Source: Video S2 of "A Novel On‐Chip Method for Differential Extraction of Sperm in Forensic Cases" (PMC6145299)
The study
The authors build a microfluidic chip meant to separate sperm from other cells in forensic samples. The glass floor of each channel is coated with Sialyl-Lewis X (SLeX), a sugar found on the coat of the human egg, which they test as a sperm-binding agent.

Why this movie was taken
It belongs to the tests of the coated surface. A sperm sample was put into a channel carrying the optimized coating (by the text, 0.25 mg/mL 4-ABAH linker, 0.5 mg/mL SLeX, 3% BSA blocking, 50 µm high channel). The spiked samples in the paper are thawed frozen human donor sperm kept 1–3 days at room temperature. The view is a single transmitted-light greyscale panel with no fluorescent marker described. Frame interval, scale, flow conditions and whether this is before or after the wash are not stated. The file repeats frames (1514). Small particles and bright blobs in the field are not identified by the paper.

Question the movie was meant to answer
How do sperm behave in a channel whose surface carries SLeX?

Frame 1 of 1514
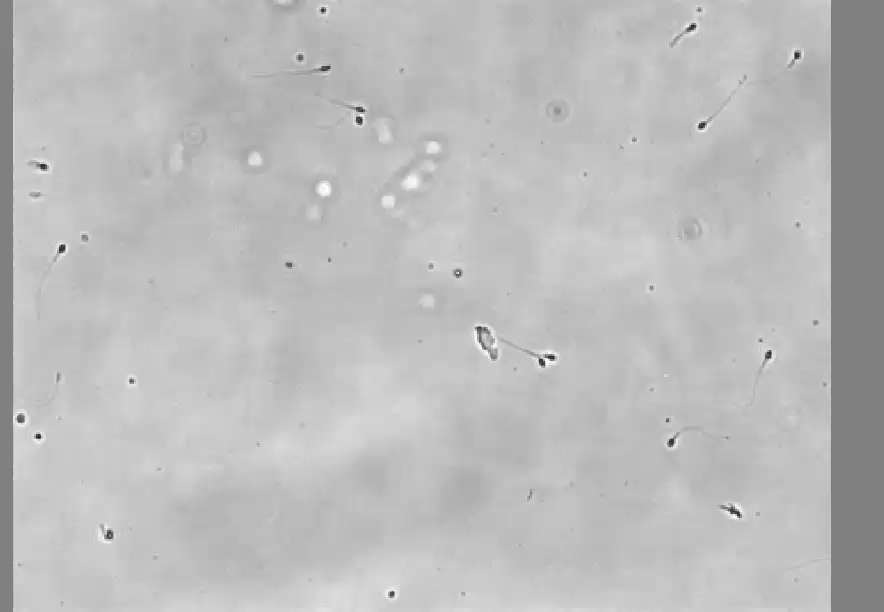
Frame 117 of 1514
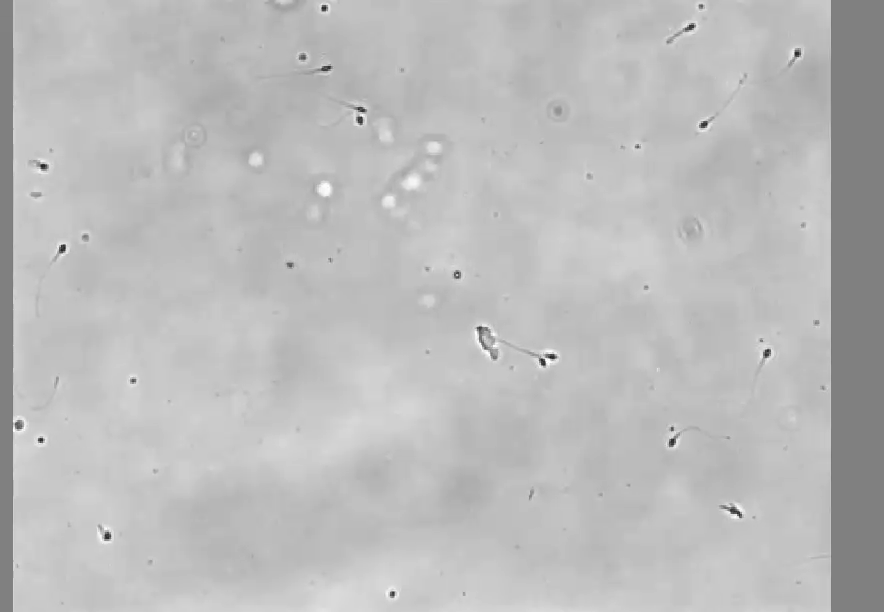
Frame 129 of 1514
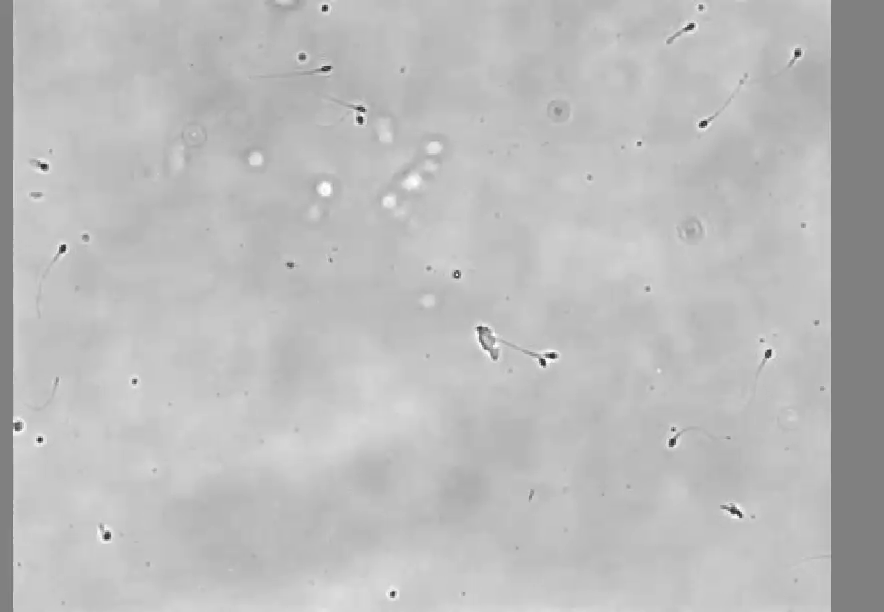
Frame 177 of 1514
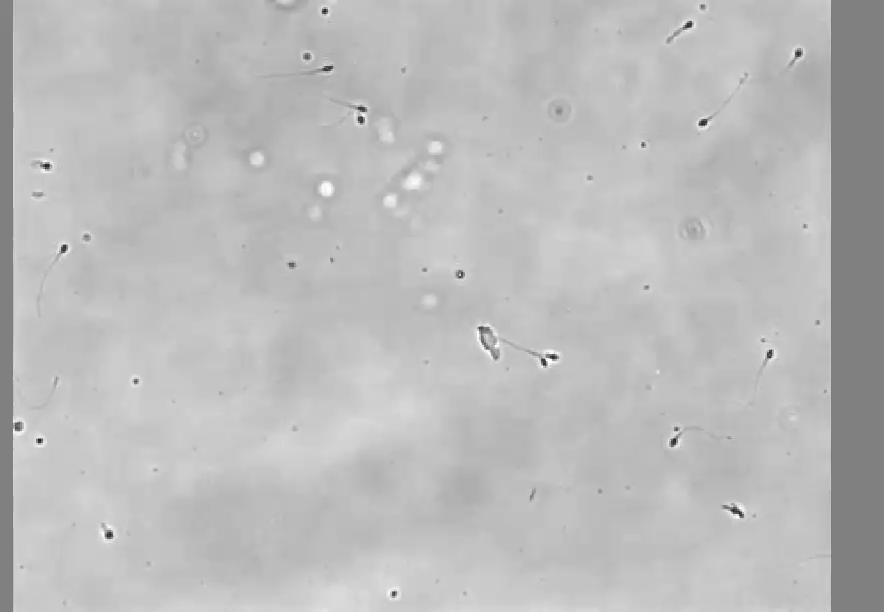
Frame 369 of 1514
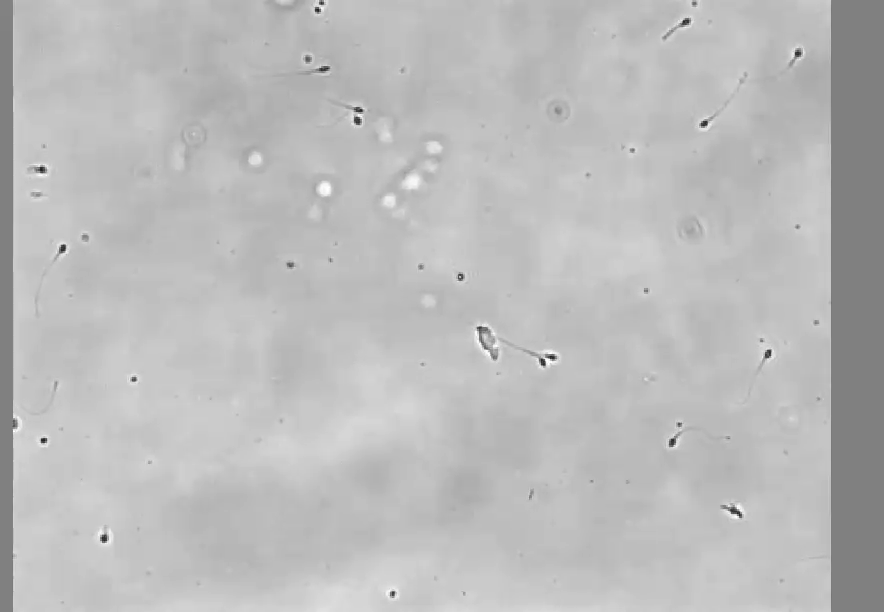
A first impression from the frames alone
One sperm head flips repeatedly between a rest position and one tilted position while its neighbour stays still. Seen: the outer head lies low beside its partner in some images (1, 87, 260, 1297) and is tilted away in others (44, 173, 303, 1383, 1437). It always tilts to the same side and then returns. The partner, the clump and the joining tail barely move. Inference: free Brownian wobble should fill a range of angles on both sides of rest. A one-sided, perhaps two-position swing suggests a hinge with a stop (the partner head), a bond that opens and closes, or twitching by a weakly active flagellum. If it is a bond opening and closing, its dwell times would measure contact lifetime with no flow needed. It could also be the only active cell in the field.

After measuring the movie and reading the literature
One sperm twitches sideways beside its stuck neighbour
Of 13 sperm heads tracked in one movie of captured human sperm, only one, paired with a nearly still neighbour, keeps swinging to one side and back faster than heat-driven jiggling allows, most likely because its own tail is still weakly active, though that cause was not tested.

Two sperm heads sit side by side at the end of a straight tail running to a clump. The first reader saw the outer head flip between rest and one tilted position. Tracking 505 decoded frames does not confirm a two-position switch: swings are graded, one mode is not rejected, and most last a single sample, so neither dwell times nor bond lifetimes can be read. What is confirmed is repeated one-sided motion: up to 4.8 px outwards from the commonest position, never more than 1 px the other way, with a second measure agreeing (r = 0.987). The partner is nearly still, and neither video refresh nor motion of other objects explains it.

The cause could not be tested: there is no viability marker, energy depletion, faster imaging or uncoated control movie. One rival can be tested, because drifting specks give the movie its own clock. This head moves 2.1-2.5 px2 per sample. Eleven other heads and a clump move 0.03-0.13, the partner 0.07, and nine free specks, most smaller than a head, 0.18-0.70. Simulated thermal motion in the measured position distribution, at the diffusivity of the fastest speck, gives about 5 large jumps and an autocorrelation of 0.81; observed are 92 and 0.22. A bond opening and closing cannot exceed free diffusion either. So 1 of 13 tracked heads is driven; for those 13, the reader's 'only active cell' alternative fits.

I infer that its own tail drives it and that the neighbour blocks one side. Support for the anatomy is mixed. In large swings a dark line appears just behind the head, above the rest level in 14 of 20. Further back, a second filament making a Y can be seen in three single frames (31, 97, 274), but the matched test found it in at most 2 of 20 and averages did not show it. Two sperm with tails pressed together and one double-headed sperm therefore both remain possible; the paper shows captured double-headed and double-tailed forms.

The paper already says that sperm in this video try to move while stuck, without measuring any. Asymmetric beating of tethered sperm, head kinking and joined sperm are known. What is left as new is one measured example: a single cell, one-sided, graded and faster than thermal. Faster imaging with a viability dye and energy depletion would test the cause.

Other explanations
Thermal wobble of a hinged head with a stop: about 7%. For: one-sided, graded, no period. Against: 5-10 times too fast for the movie's own specks even in the measured potential. || Bond opening and closing as sole cause: about 5%. A bond alone cannot move a head faster than free diffusion; adhesion modulating active motion stays open (BIC gain 42). || One double-headed or double-necked sperm: about 40% as to anatomy. Fig. 2d shows captured double-headed and double-tailed forms, the far tail is one strand, and the matched test finds no far fork. Activity would then still be needed. || Partner's or shared tail driving the outer head: about 5%; partner and tail nearly still. || Unseen bacterium or hidden motile cell pushing: about 5%; none seen, not excluded. || Local flow, vibration, stage: <3%. || Compression: <3%.

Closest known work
Nearest: PMC6145299 (source, opened): captured sperm 'trying to move', same movie; new here is only the measurement: which cell, one-sided, graded, non-thermal. PMC5680276 (opened): human sperm tethered by the head, asymmetric tail beat near 20 Hz; here the head is the free end and no beat is resolved. PMC8217517 (opened): asymmetric head kinking of about 45 deg coupled to tail beat; ours is about 8 deg, tail beat unseen. PMC4354980 (opened): mouse sperm loosely tethered to surfaces or each other, reversible, asymmetric beat. PMC10164193 (opened): human sperm attached at heads with unbound beating flagella; here the heads are apart and the tails appear joined. PMC7463926 (opened): agglutinated bovine sperm keep motility longer; n = 1 here cannot test that. PMC10916019 (opened): human beat range 0-30 Hz.

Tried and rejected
1) Peak-based tracker gave apparent one-sided jumps in other sperm; discrete levels showed peak switching, removed by centroid tracking. The 1.18 px2 speck of a check was the same error: 0.24 in y when re-tracked. 2) In a check one speck track jumped to a sperm head (labelled 671,439) and was dropped; one was skipped. 3) First fork test (19 of 20 positive) used an unmatched row and could include the shared tail; the matched test gave 14 of 20 next to the head and 0-2 of 20 at the other settings, including 0 of 20 on the head row itself, where the rest tail contaminates the control. 4) Averaged fork profile: no clean second line. 5) Exact duplicate frames not separable, so dwell statistics dropped. 6) Period: none, aliasing possible. 7) Slow change: 'out' fraction varies 0.14-0.50 per 50 kept frames, unexplained.

